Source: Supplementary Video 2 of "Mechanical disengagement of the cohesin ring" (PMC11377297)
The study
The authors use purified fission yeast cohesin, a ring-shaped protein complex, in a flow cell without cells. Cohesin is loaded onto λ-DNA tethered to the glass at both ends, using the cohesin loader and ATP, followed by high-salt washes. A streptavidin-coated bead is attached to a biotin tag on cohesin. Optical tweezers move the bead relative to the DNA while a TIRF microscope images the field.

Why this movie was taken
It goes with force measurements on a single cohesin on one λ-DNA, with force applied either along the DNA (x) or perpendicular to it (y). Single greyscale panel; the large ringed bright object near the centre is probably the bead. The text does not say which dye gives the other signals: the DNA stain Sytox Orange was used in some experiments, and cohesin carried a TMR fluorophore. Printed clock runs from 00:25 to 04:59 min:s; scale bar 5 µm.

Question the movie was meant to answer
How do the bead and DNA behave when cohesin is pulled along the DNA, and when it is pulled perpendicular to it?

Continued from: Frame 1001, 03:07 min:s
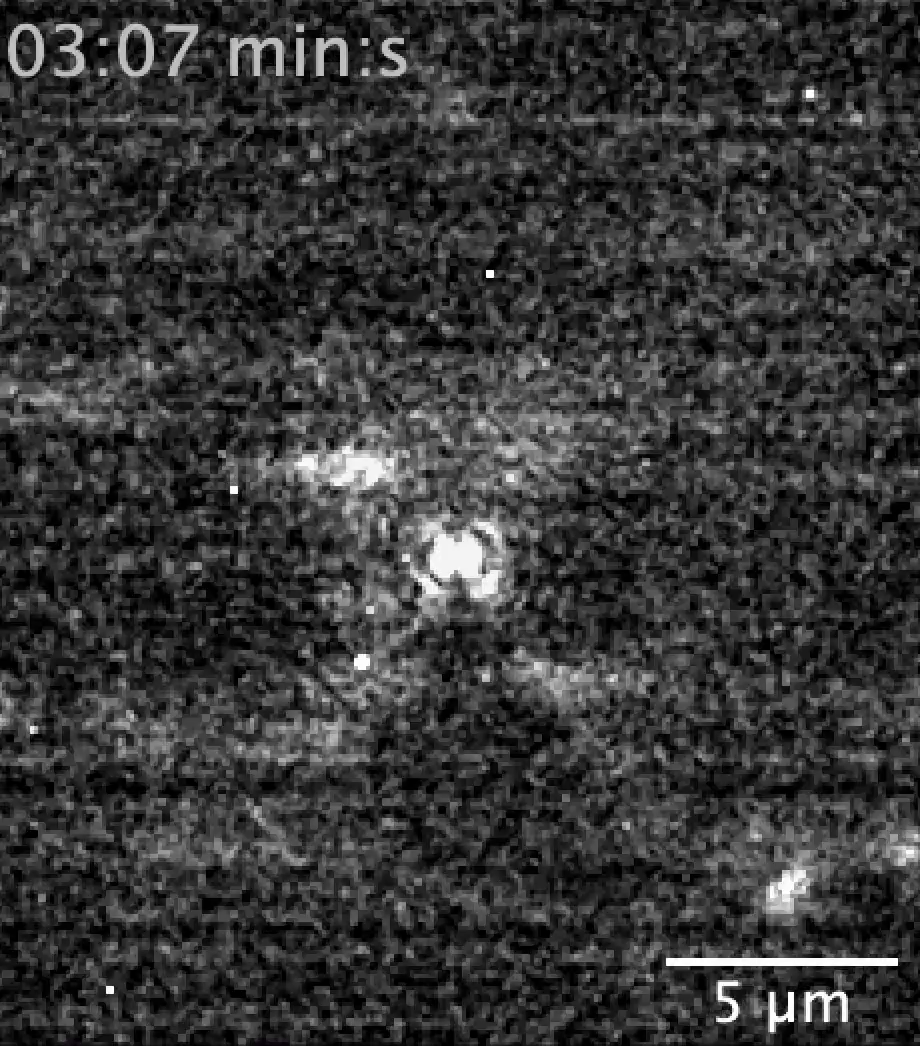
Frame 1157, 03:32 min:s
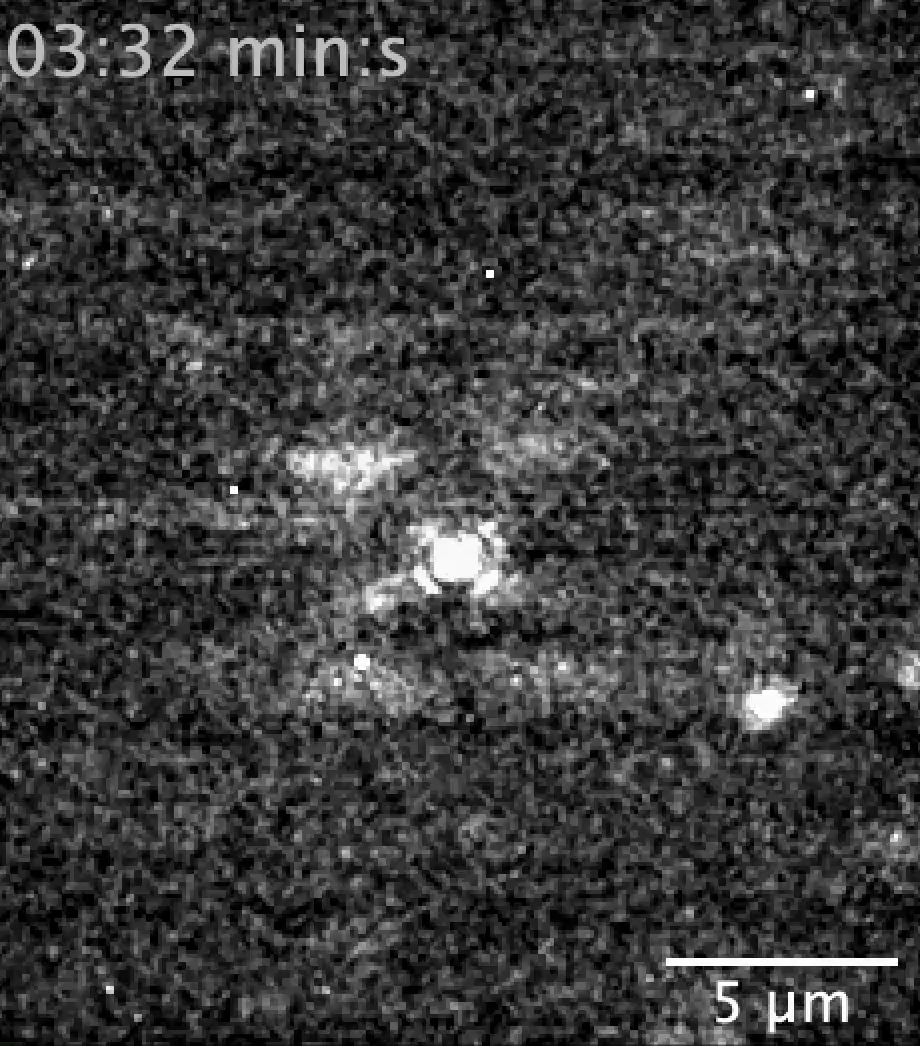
Cohesin is being unloaded while still holding the DNA, as the perpendicular offset shrinks. The surface returns about 4.5 µm toward the bead at a fairly steady 0.18 µm/s, although individual coils wobble around that pace. The inverted V collapses in step: its arms flatten from about 60° and 54° at 03:08 to about 30° at 03:32, always meeting at the bead.

The right arm is strong at 03:20, running from below the bead toward the bright coil much as it did at 02:05, and by 03:28 short arms slope away from both lower flanks. The bow retraces the shape it had at the same offset on the way out, so nothing slipped out of the ring or gave way at the peak. As slack returns the arms should become broader and more flexible.

One left strand travels with the surface, reaching the bead's level by 03:28 and passing it by 03:32 without a kink. It is the same neighbour that passed the other way earlier. The level patch about 2.5 µm below the bead does not move and is scattered light. I see no release.

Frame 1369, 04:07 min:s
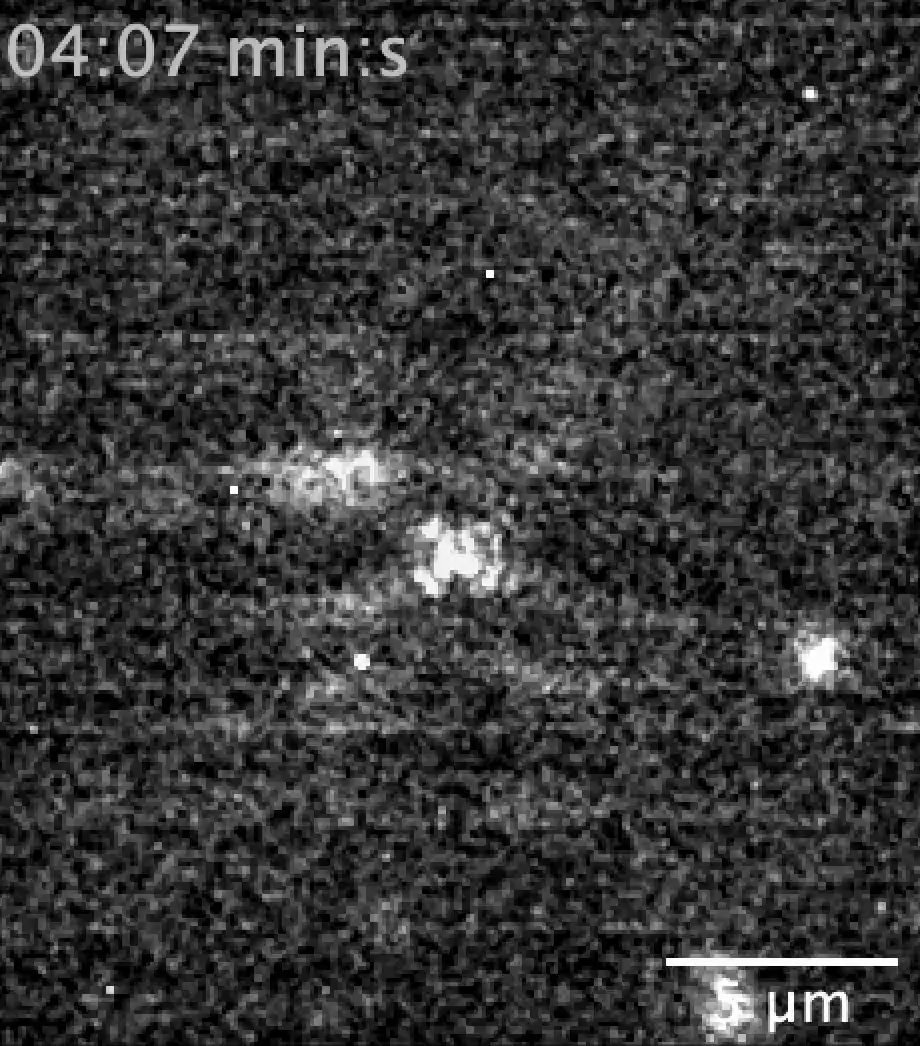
Cohesin's sideways unloading has paused, and the ring is being drawn along the DNA again while the strand stays bowed. The surface moves leftward about 2 µm by 03:46, waits until about 03:50, then runs rightward nearly 3 µm by 04:06, at about 0.2 µm/s. Since the trapped bead stays put, it travels right, then left, relative to the DNA. The crosswise offset stays nearly constant until about 04:01, then starts to shrink.

Both arms remain attached to the bead throughout, and their slopes trade places. At 03:48 the left arm is the shallower, about 20° against 34° on the right; by 04:04 this is mirrored. This is what a bend point moving between fixed DNA ends should do: the arm on the side the bead approaches becomes shorter and steeper. A ring sliding along a bent helix fits. Slopes alone do not exclude a fixed grip on slack DNA, but the first lengthwise runs, where no DNA bunched up beside the bead, make that less likely.

The level patch below the bead does not move and is scattered light. I see no release.

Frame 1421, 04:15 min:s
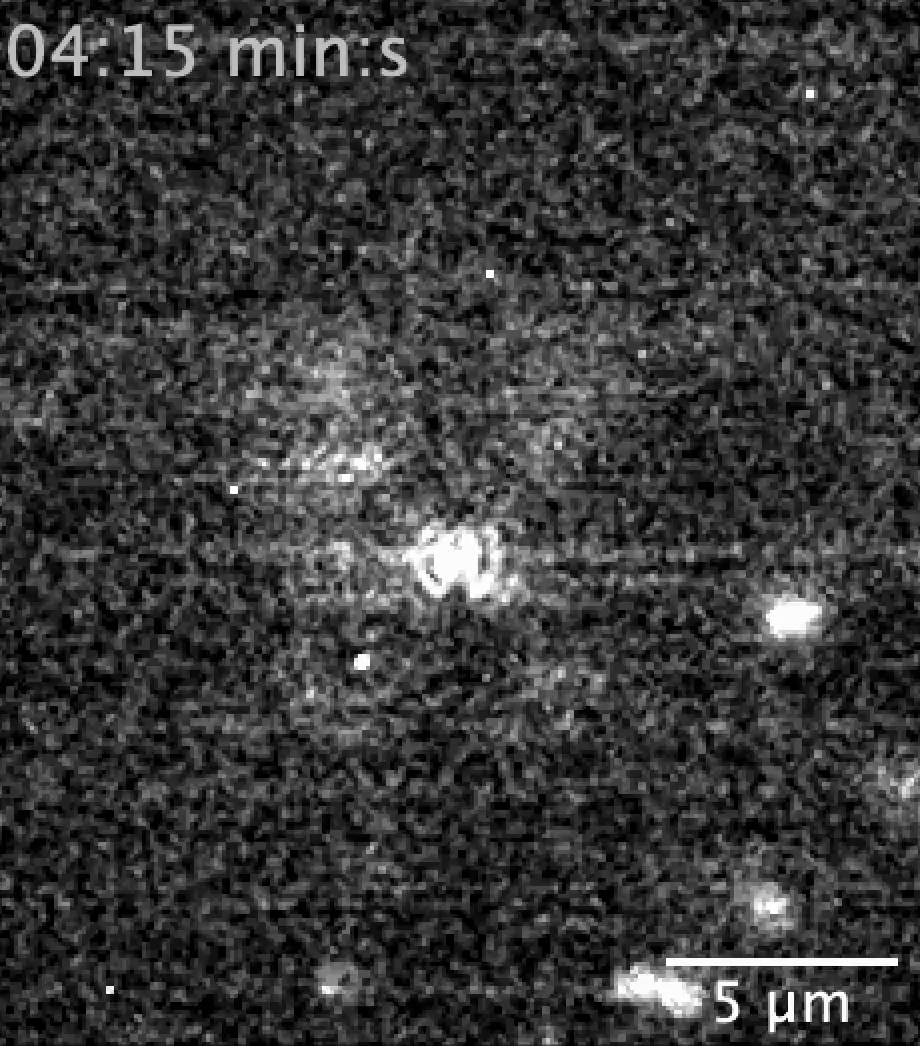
Cohesin's sideways load is close to zero now, as the ring is brought back to the DNA's resting line. Travel along the DNA has stalled: the surface coils make no net progress lengthwise. Instead they move crosswise, undoing the earlier pull by a further micrometre or so, while the trapped bead stays put. Individual coils wobble by several tenths of a micrometre around that.

The arms that sloped from the bead at 04:07 flatten to about 10° by 04:12, and by 04:15 the strand runs almost level through the bead on both sides. The bow has thus relaxed all the way in step with the surface, with its centre at the bead to the end, as a helix still threaded through a ring should. A straight strand by itself cannot distinguish a threaded ring from a released one, but the bow shrank gradually and never snapped flat.

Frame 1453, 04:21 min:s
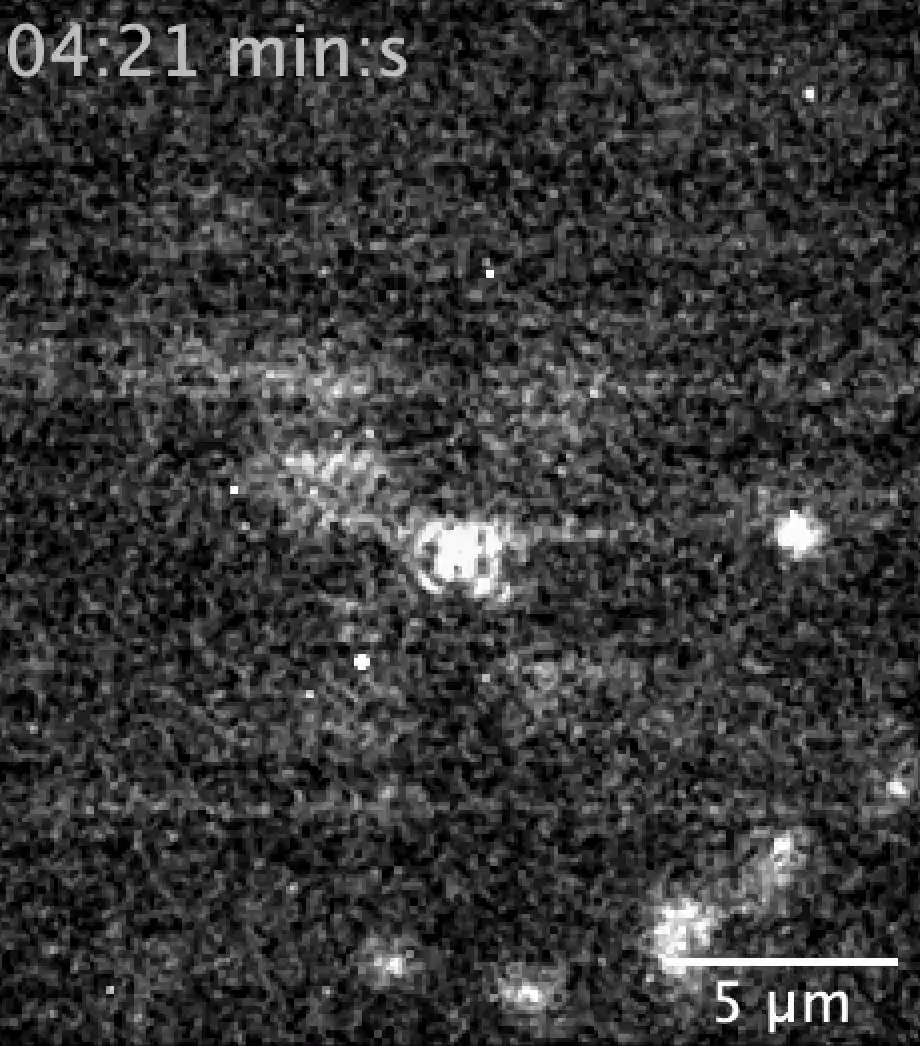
Cohesin has passed through zero sideways load and is starting to be pulled across the DNA in the opposite sense. The surface keeps moving crosswise, by about 1 µm in 6 s, while the trapped bead stays put. Lengthwise drift is negligible.

By 04:20 to 04:21 the strand rises gently from the bead on both sides, at about 10°, so its middle lags behind the surface while its outer parts move on. That is a shallow bow of the opposite sign to the first, again with its point at the bead. A ring still enclosing the helix would hold it back like this, whereas a strand that had come free would have kept straight and moved off with the surface.

The bow is still small, and on the left it runs close to a bright patch that stays fixed beside the bead and is scattered light, so a deepening bow would strengthen the case. I see no snap-back.

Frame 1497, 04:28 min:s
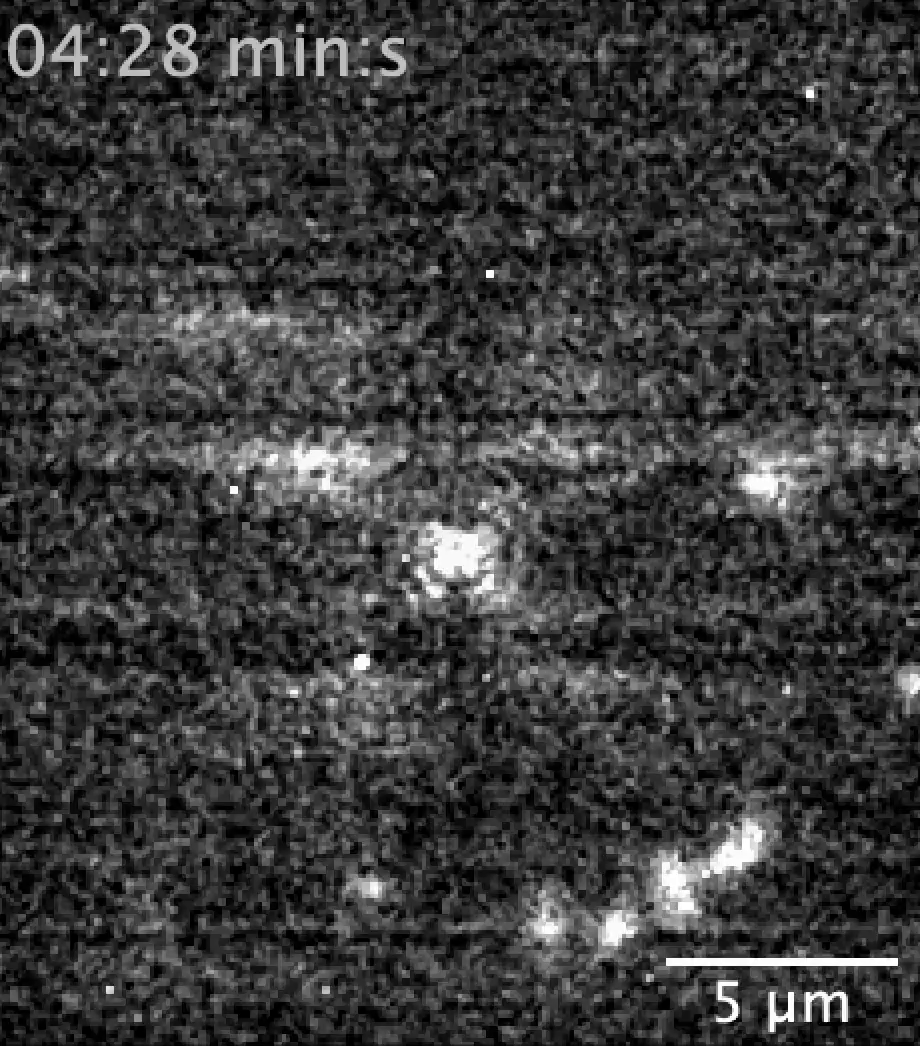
Cohesin is holding the DNA against the new pull, because the bow deepens on both sides of the bead. The surface carries on crosswise by about 1.1 µm while the trapped bead stays put; single coils swing by up to 1.5 µm between frames, but their average pace is steady. Lengthwise drift is small.

At 04:23 to 04:24 a band slopes up from the bead's left flank, and a matching one rises on the right. By 04:28 both arms stand at about 25 to 30° from the DNA axis, forming an upright V with its point at the bead, the mirror image of the first pull. The ring therefore resists from either side, as expected if it encloses the helix rather than clinging to one face of it.

The nearly level segments about 2 µm beyond the bead on both sides coincide with patches that stay fixed beside it, so they are mostly scattered light, and the lack of a dip in them does not argue for release. I see no snap-back.

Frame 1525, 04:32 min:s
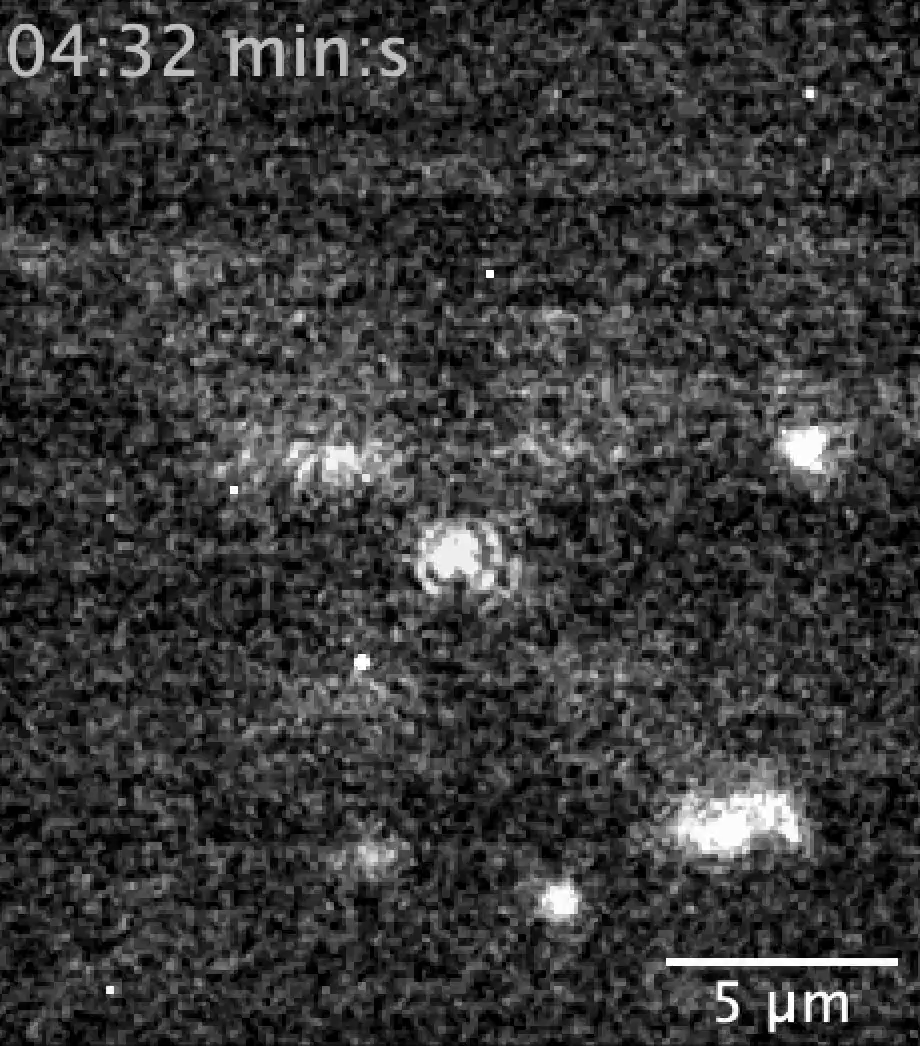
Cohesin is probably still holding the DNA as the pull in the new direction continues, though the bow is harder to see in this interval. The surface advances only about 0.7 µm crosswise while the trapped bead stays put, so load rises only slightly. One coil near the upper strand also swings about 1 µm lengthwise, but its neighbours do not follow, so this is probably thermal motion rather than renewed sliding along the DNA.

Faint arms still rise from the bead on both sides, at roughly 30 to 45°, a little steeper than at 04:28. They are broad and weak, as slack DNA wobbling in and out of the TIRF layer would be. The level signal about 2 µm beyond the bead is largely the fixed scattered light beside it, so its failure to kink is no sign of release.

The separate bright coils crowd together by 04:32, away from the bead, so flexible DNA fluctuating on its tethers explains this better than cohesin activity.

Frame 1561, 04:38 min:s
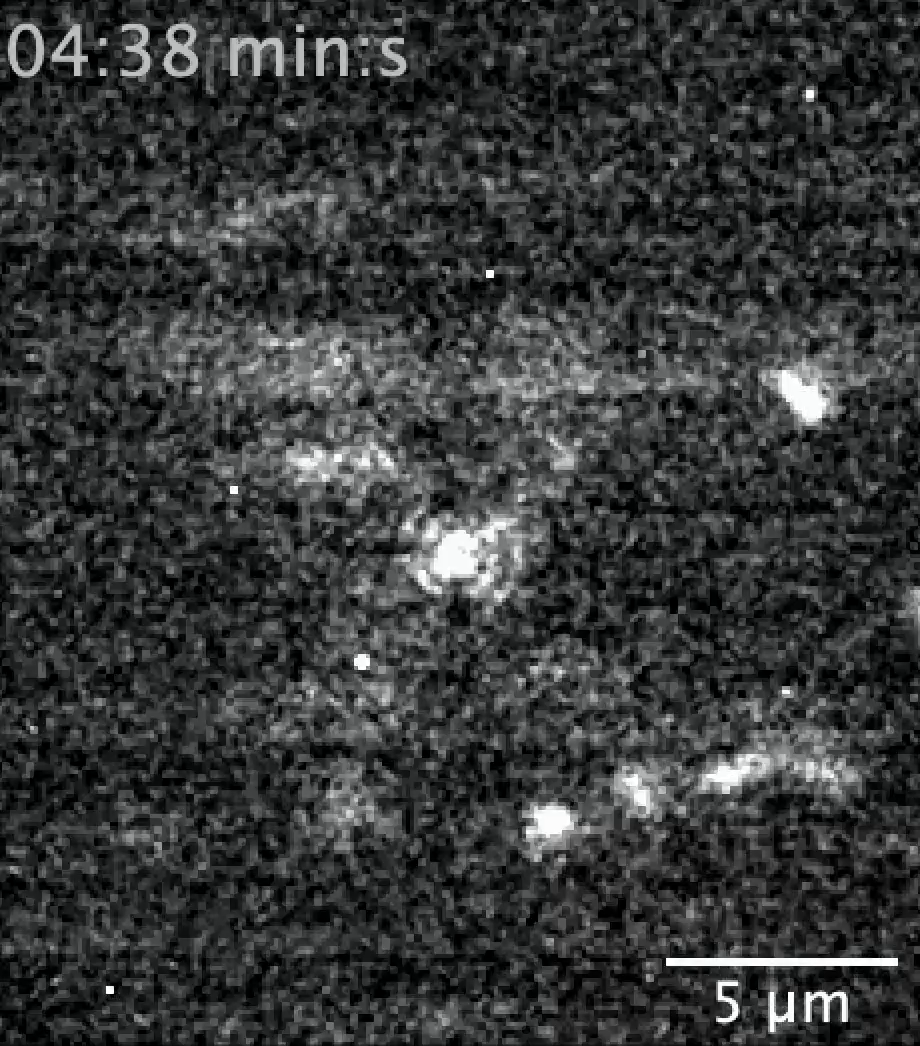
Cohesin is still being pulled crosswise and still holds the DNA back at the bead. The surface moves about 1.1 µm further by 04:38 while the trapped bead stays put, so the ring should now be under more load. Over these seconds a two-armed V stands on the bead, its right arm at about 40° from the DNA axis and its left arm fainter and somewhat steeper. The small spot beyond the bead's upper right flank at 04:38 lies on the right arm.

A nearly level strand almost 4 µm beyond the bead runs toward the outer coil without bending. Because the V is present at the same time, this is probably a neighbouring DNA and not the carrier set free. The patch on the opposite flank ignores the motion, as scatter would.

The lower-right cluster, merged at 04:32, separates and by 04:38 one member stretches into an arc of about 3 µm. This fits several flexible, tethered DNAs fluctuating rather than compaction by cohesin. I see no snap-back.

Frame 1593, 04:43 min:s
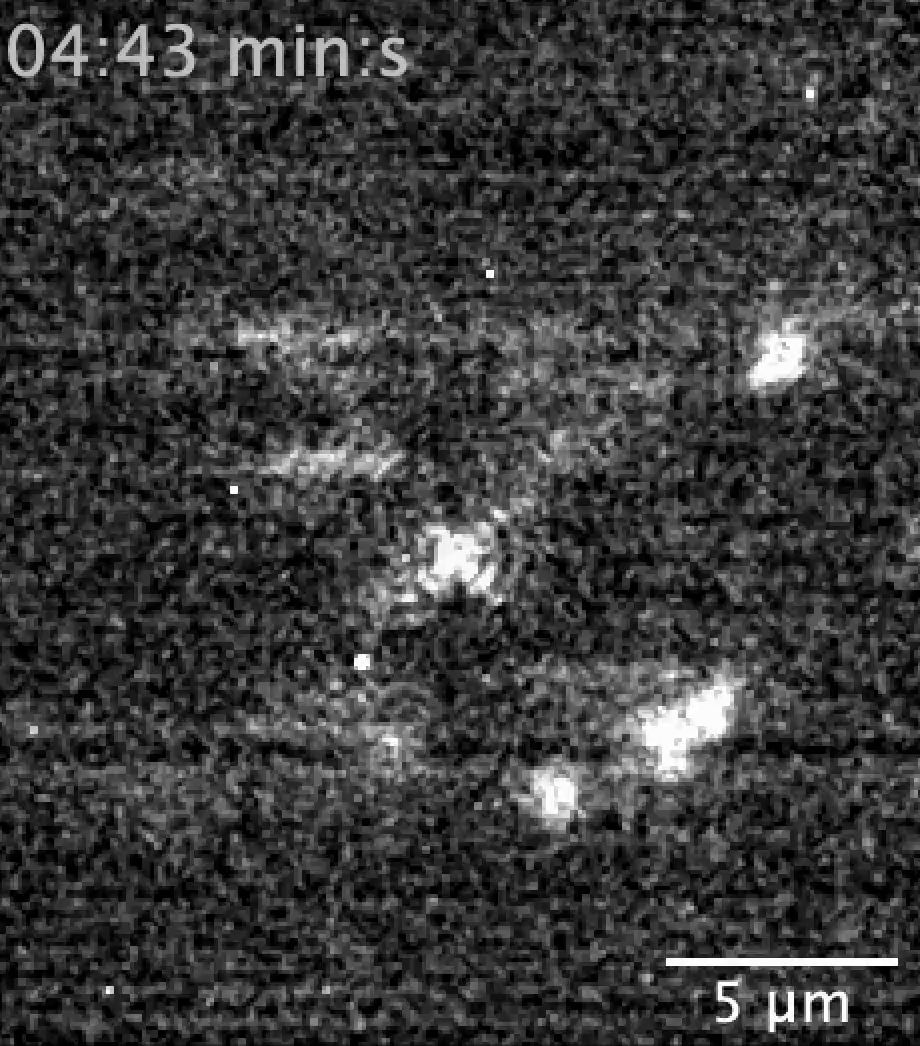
Cohesin continues to hold the DNA in the new pull direction, and one side of the bow is now plain in single frames. The surface advances about 1 µm crosswise by 04:43 while the trapped bead stays put. At 04:41 a DNA-like band slopes from the bead's upper right flank. It is fainter at 04:42 but returns at 04:43, running about 2 µm clearly and perhaps 4 to 5 µm in all toward the outer coil. Its slope, about 40 to 45° from the DNA axis, keeps increasing as the offset grows. A ring catching the helix at the bead would draw out such an arm as slack is used up.

The left arm is weaker. It is visible from 04:39 to 04:41 when those seconds are taken together and then sinks into the background, probably because it lies where the bead's own scattered light is strongest and where less of it sits in the TIRF layer. The level strand 4 to 5 µm beyond the bead stays straight beside the V, as a neighbour would. I see no snap-back.

